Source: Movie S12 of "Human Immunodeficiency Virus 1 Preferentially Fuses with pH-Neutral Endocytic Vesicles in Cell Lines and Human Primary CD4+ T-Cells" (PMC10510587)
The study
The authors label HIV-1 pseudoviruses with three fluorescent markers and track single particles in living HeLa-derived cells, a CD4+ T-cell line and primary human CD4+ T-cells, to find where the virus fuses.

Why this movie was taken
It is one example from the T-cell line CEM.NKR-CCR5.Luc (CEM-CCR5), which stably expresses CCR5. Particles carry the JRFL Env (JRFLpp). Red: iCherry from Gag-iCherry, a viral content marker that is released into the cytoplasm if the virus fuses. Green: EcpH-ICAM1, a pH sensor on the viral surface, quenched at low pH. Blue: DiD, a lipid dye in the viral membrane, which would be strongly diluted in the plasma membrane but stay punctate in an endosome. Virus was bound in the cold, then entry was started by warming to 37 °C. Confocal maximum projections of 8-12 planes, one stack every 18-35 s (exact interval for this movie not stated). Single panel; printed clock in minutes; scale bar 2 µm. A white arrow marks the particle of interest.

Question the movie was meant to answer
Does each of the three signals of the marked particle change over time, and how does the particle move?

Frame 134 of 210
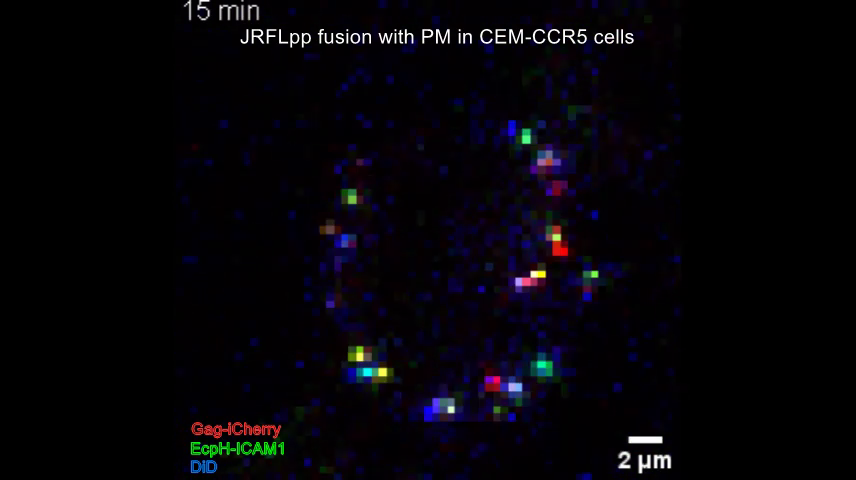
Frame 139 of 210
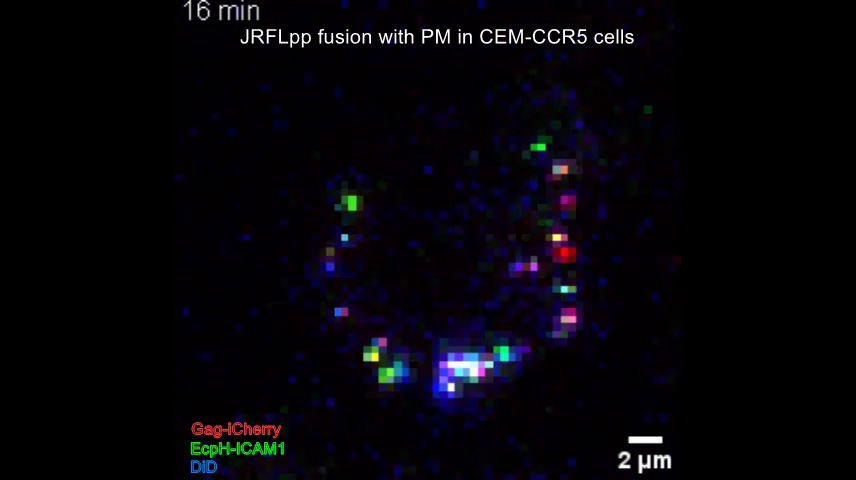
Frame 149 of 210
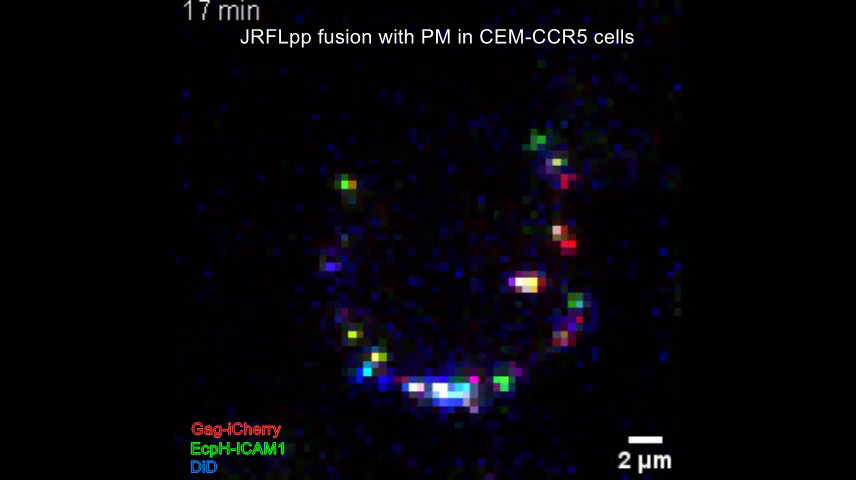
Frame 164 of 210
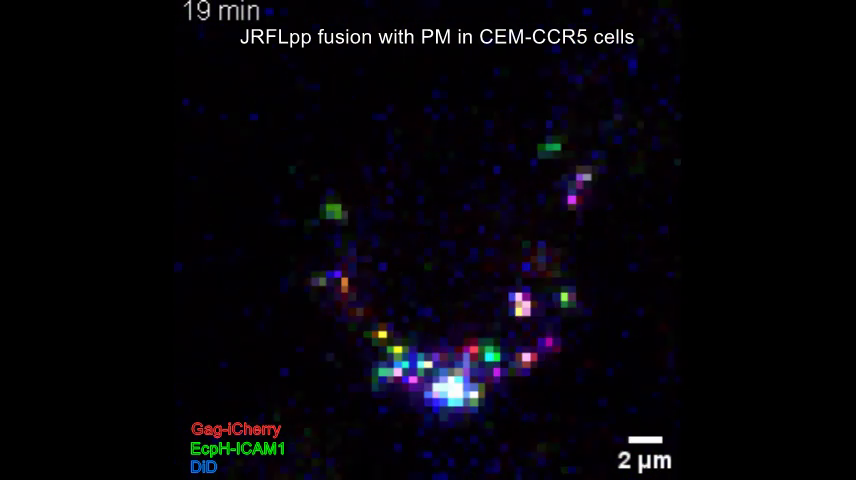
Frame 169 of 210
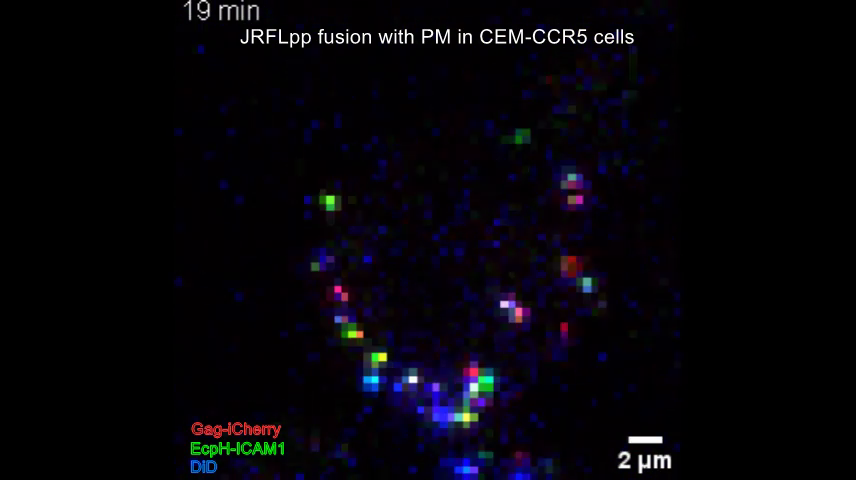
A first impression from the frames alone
Virus packing at one cell pole looks rhythmic, with a cycle of roughly 1.3-1.5 min. Seen: the far-edge virions are packed into a bright three-marker mass at frames 139-141, 149-152, 163-164, 174-180 and 189-191. They are spread out at 134, 146, 157, 169, 182-185 and 194. That is five pack/spread cycles about 11-14 frames apart, or roughly 1.3-1.5 min by the printed clock. Weaker alternation at a similar spacing may start near frame 69 (denser at 69/79, 90-96, 104, 118, 129; looser at 73, 101, 109-113, 124). The notes call the crowding reversible but do not report a rhythm. Inference: bound virions may act as fiducials for an actomyosin cortical oscillation. Shape oscillations driven by Rho/myosin and calcium are known in other cells, and Env engagement of CD4/CCR5 can signal to these pathways, so a link to bound virus is possible but untested. A maximum projection does not add signal along z, so the brightening needs in-plane convergence or refocusing. With stacks every 18-35 s there are only a few samples per cycle, so aliasing or periodic focus drift is a real alternative.

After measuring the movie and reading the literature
Viruses expose a rhythmic pulse in T cells
In one of the two T-cell-line cells that could be tested, viruses stuck to one end crowd together and spread apart about every 85 seconds, probably because the cell rhythmically squeezes and bulges there, though the cause was not tested.

What is missing comes first. There is no actin, myosin, membrane or calcium channel, no inhibitor, no Env-less virus on T cells and no faster imaging. Cause and trigger are untested. The clear rhythm is in one cell: 1 of 3 testable imaged T cells, or 1 of 2 CEM-CCR5 cells.

In that cell the observation holds. The file contains 79 distinct stacks about 17.5 s apart, about five samples per cycle. Over stacks 27-78, far-pole signal in all three channels oscillates at 4.8 stacks, about 85 s, beyond an autocorrelated-noise null, with eleven main peaks. It is absent in the first 27 stacks, weak in the middle and strong at the end, where red and green roughly double at each peak. The pole lies inward near peak density and outward about two stacks later, and the lower-left flank moves inward in step. This looks like squeezing followed by bulging.

Several measurements pull the other way. Pole displacement is significant over the whole span but not in either half. A threshold edge hardly tracks brightness. Upper and right-hand regions also shift at this period, although their brightness does not, so the movement is not strictly confined to the pole. Non-pole signal falls as the pole brightens. Rocking of the whole cell therefore remains a serious rival. The marked virus shows no rhythm, but that track is weak.

A focus cycle is less likely. A focus module was used and the late steps are close to five stacks, but early steps are nearer four to four and a half. In Movie S13 one off-cell object pulses at 4.8 stacks while the imaged cell does not. That the object is another cell's pole is inference. S13's blue background was also rhythmic in a measure that includes the object. The primary T cell had no consistent rhythm. A faster oscillation could alias to this period.

The paper reports none of this in the passages, legends and Fig. S5 examined; the main figures were not opened. The kind of behaviour is known. The nearest paper opened describes migrating mouse T cells whose shape oscillates every 100 s with uropod retraction (PMC9090490). Periodic cortical activity in T-lymphoblasts lacking microtubules dates from 1989 (original not opened). What is left as new is modest: one CEM-CCR5 cell, with no microtubule drug mentioned, on which bound HIV particles reveal the rhythm and are gathered by it. Faster imaging with a membrane dye and myosin marker, with and without virus, would decide the cause.

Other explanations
1. Whole-cell rocking or rolling through the imaged slab, or a whole-cell deformation not centred on the pole (about 25%). For: positions of the upper and right-hand regions share the period and non-pole signal falls as the pole brightens (r = -0.52). Against: brightness elsewhere is not rhythmic; the flank moves inward as the pole does, as in a squeeze.
2. Focus or stage cycling (about 10%). For: DefiniteFocus module; late steps almost exactly 5 stacks; positions across the cell share the period; blue whole-field background in S13 stacks 0-38 is also rhythmic (p < 0.001), though that measure includes the pulsing object and was not re-measured without it. Against: early steps 4.0-4.6 stacks and S13 pulses about 4.7, so not locked to 5; absent in stacks 0-26; S13's imaged cell does not pulse.
3. Laser or display flicker (<2%). The off-cell background patch is not rhythmic. The whole-field green background is (p < 0.001), but it includes the pole's halo.
4. Chance (<2%): rejected over stacks 27-78.
5. Aliased faster rhythm (for example about 22 or 15 s): same biology, wrong period; not testable here.
6. Env/CD4/CCR5 signalling, or cold-induced microtubule loss, as trigger: neither tested.

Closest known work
Nearest opened: PMC9090490 (passages). T cells in 3D matrix show shape oscillations every ~100 s with uropod retraction. Same: T cells, close period, retraction of one pole. Different: mouse cytotoxic T cells, migrating in matrix, no virus.
Nearest in kind, NOT opened: Bornens, Paintrand and Celati 1989, J Cell Biol, 'The cortical microfilament system of lymphoblasts displays a periodic oscillatory activity in the absence of microtubules' (KE-37 T-ALL line), known only from its title and PMC2808253. Paluch et al. 2005, likewise only as a reference.
PMC2808253 (opened in passages): CCRF-CEM T cells bleb through RhoA/ROCK after microtubule loss; no period in the passages read.
PMC2705188 (opened in passages): suspension DT40 B cells contract in nocodazole.
PMC8982894 (opened in passages): pulsed contractions 60-200 s; mouse-embryo waves 80 s.
PMC12849310 (opened in passages): surface waves pass without net displacement of attached beads in Dictyostelium.
Left as new: one human CEM-line cell with bound HIV particles periodically gathered at a pole, with no microtubule drug mentioned for this movie.

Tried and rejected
Repeated frames: 2-3 copies per stack, so only distinct stacks were used. Threshold outer edge: noisy, r = -0.22 with brightness. Block scan over all frequencies: dominated by slow trends, recovers the pole only marginally (0.10 against null 0.09), so its negatives are not used. Band test: recovers the pole (fraction 0.76, p < 0.001) and is used. S13 whole-field hits (signal p = 0.002, spread p < 0.001, centroid x p = 0.001, blue background p < 0.001): the signal hit is traced to the off-cell object; the blue background was not re-measured without it. Blue object at the bottom edge of S12: not clearly correlated with the pole (r = -0.20).

